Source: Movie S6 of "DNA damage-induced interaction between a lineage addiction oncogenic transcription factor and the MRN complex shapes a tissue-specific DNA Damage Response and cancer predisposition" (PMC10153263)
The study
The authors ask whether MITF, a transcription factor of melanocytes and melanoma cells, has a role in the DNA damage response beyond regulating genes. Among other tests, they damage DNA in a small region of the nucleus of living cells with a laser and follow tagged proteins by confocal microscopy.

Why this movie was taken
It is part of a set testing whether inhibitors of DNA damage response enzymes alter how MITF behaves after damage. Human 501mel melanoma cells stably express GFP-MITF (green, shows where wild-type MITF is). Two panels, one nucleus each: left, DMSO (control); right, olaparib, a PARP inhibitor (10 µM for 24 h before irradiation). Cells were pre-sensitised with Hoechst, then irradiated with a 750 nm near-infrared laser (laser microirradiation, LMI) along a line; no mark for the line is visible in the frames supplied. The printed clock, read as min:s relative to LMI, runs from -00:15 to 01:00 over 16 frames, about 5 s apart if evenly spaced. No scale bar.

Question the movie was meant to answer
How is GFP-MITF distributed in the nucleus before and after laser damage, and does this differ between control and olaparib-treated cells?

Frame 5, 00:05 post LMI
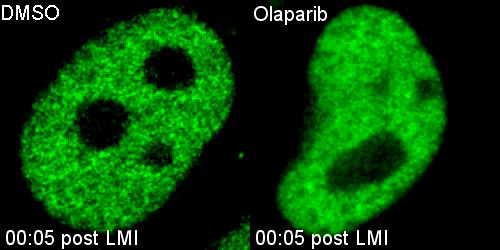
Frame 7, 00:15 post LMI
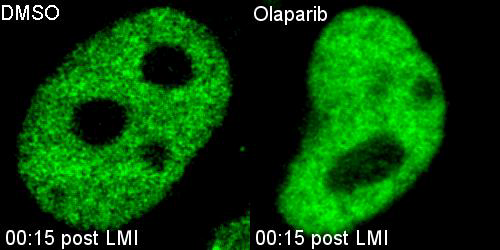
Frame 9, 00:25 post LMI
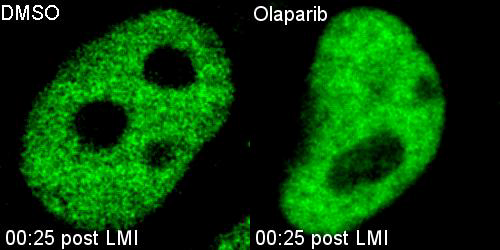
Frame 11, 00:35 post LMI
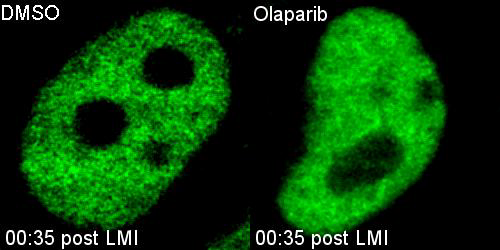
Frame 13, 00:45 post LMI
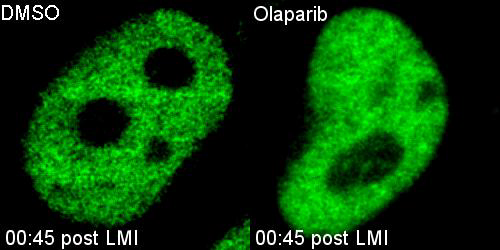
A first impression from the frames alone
GFP-MITF gathers within about 5-15 s along two straight, parallel lines and stays there for the minute. Seen: no line in frames 1-4; two weak bands appear at 00:05, are clearer by 00:15, and persist to 01:00, mostly 12-24% above their flanks in the earlier notes, while most MITF stays in the nucleoplasm. Known: the undamaged 501mel pool is partly diffusing and partly bound for long times. Inference: a mobile share of a sequence-specific transcription factor is captured on damaged chromatin faster than a transcriptional response could act. What holds it (DNA, a repair protein or poly(ADP-ribose)) is not shown. No dark bleached stripe precedes the gain, so the laser spared GFP or unbleached MITF refilled the path within one frame interval. The background mentions a line; two lines suggest a two-path irradiation region.

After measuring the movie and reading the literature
MITF becomes brighter on two laser-damaged lines
In one control melanoma nucleus the gene-regulating protein MITF becomes modestly brighter along two laser lines within a few frames of irradiation and stays so; the source paper itself shows this nucleus and plots this effect, so it is sound but not new.

First, what was not tested. The movie contains no laser coordinates, damage marker, GFP-alone cell or DNA-binding-dead MITF, so what holds MITF cannot be decided. The strictest pixel test is a tie in this nucleus.

In the one control recording, two horizontal lines of GFP-MITF brighten after the laser. Their share of nuclear signal leaves the pre-laser range (maximum 1.073) in frame 5 for the upper line and frame 6 for the lower, and the upper reaches 1.28 by the end. Vertical drift is at most 0.4 px. Frame 5 alone is marginal: oblique windows reach the same value. With nucleoli and edges removed and each line compared with its flanks, the lines stand at 1.17 and 1.16, but the best oblique window reaches 1.18. I accept them because there are two, at one angle, where the authors put arrowheads on this same nucleus.

Two things happen together. Signal on the lines rises by 9-18% through frame 15, ending at 6%, while signal elsewhere falls to 0.82. The first reader described only capture. The paper attributes the contrast mainly to loss elsewhere, and its mean stripe curves do not rise for wild type.

Repeats are mixed. By the strict test, lines pass in 3 of 3 nuclei given ATM or ATR inhibitors, and in 2 of 2 given olaparib, which goes against a complete block by olaparib. In this movie the olaparib line comes late, from about frame 9. With the DNA-PK inhibitor one nucleus fails and one is borderline. Undrugged S7 wild type ties, three mutant nuclei fail and E318K is marginal. S4, S5 and S6 share one control recording, so they are not repeats of one another.

The source paper already reports this. Figure 4C shows the nucleus and plots control rising to ~1.35 and olaparib creeping to ~1.08. The method scheme draws two laser lines, supporting the reader's guess of two paths.

Speed is uncertain. Figure 4C spans -30 to 120 s where the movie clock spans -15 to 60 s, so '5-15 s' may be 10-30 s; this comparison is by eye. Figure 4H shows wild type rising later still, and the text says detectable after 30 s.

Related behaviour is known: CTCF arrives within 30 s and TRF2 rapidly, both blocked by PARP inhibition. The observation stands for one nucleus, its mechanism is untested, and it is the paper's own stated result.

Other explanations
1. Loss elsewhere with retention on the lines. For: off-stripe falls to 0.82 and the paper favours it. Against: on-stripe rises 9-18% in frames 5-15. Contributes; sole cause about 15%.
2. General opening of damaged chromatin, or PAR binding, raising occupancy of many DNA-binding proteins. For: CTCF and TRF2 behave this way. Against: late lines persist in 2 of 2 olaparib nuclei, so full PARP dependence is not shown here. About 35% as mechanism; not separable.
3. Texture, drift or scan artefact in this nucleus. For: the strict test ties. Against: two rows, fixed, absent before the laser, best at 0 deg, at the authors' arrowheads. About 6%.
4. Laser-made autofluorescence. Would be immediate; signal grows over frames and is missing in WT NU7441. About 3%.
5. GFP-driven accumulation. No live GFP-alone control; HA-MITF in Fig. 4A,B argues against. About 4%.

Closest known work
Nearest: PMC10153263 (opened; the source): same nucleus, same two lines, same readout. Left as new: only the split into gain and loss for this one nucleus, the clock conflict, and the late olaparib line, which Fig. 4C already plots.
PMC5337984 (opened): GFP-CTCF, a sequence-specific factor, reaches laser lesions within 30 s; olaparib abolishes it. Other protein; zinc fingers bind PAR.
PMC4756852 (opened): TRF2 rapidly recruited after femtosecond NIR laser, PARP-dependent; ATM/DNA-PK inhibition had only a minor effect.
PMC8599806 (opened, one passage): ID3 binds MRN; nothing on MITF stripes in it.
PMC13398355 (opened, passages): MITF depletion and genome instability; no stripes in the passages returned.
PMC8015226 (abstract only): DROSHA at breaks through MRN.

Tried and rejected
Drift and scan artefacts. Counting the S4 and S5 DMSO panels as repeats: same recording. S7 S325A peak of 1.9 at row 214: moving nuclear edge; gone in the strict test. KU55933 row 36: noisy before the laser (0.77-1.14).
Corrected from my first draft: I omitted the S8 S325E olaparib line at row 62 (1.23 in frames 9-16); the strict test finds it at row 61, 1.18 vs 1.115, against the paper's 'abolished'. I counted S8 S325E DMSO as a two-line repeat; it fails the strict test. I called NU7441 lines absent in two nuclei; one is borderline.
Test sensitivity: VE821, visible by eye, passes on one line and ties on the other; WT NU7441 fails. It is conservative, and a failure in a grainy nucleus is weak evidence of absence. No systematic transcription-factor screen was returned.

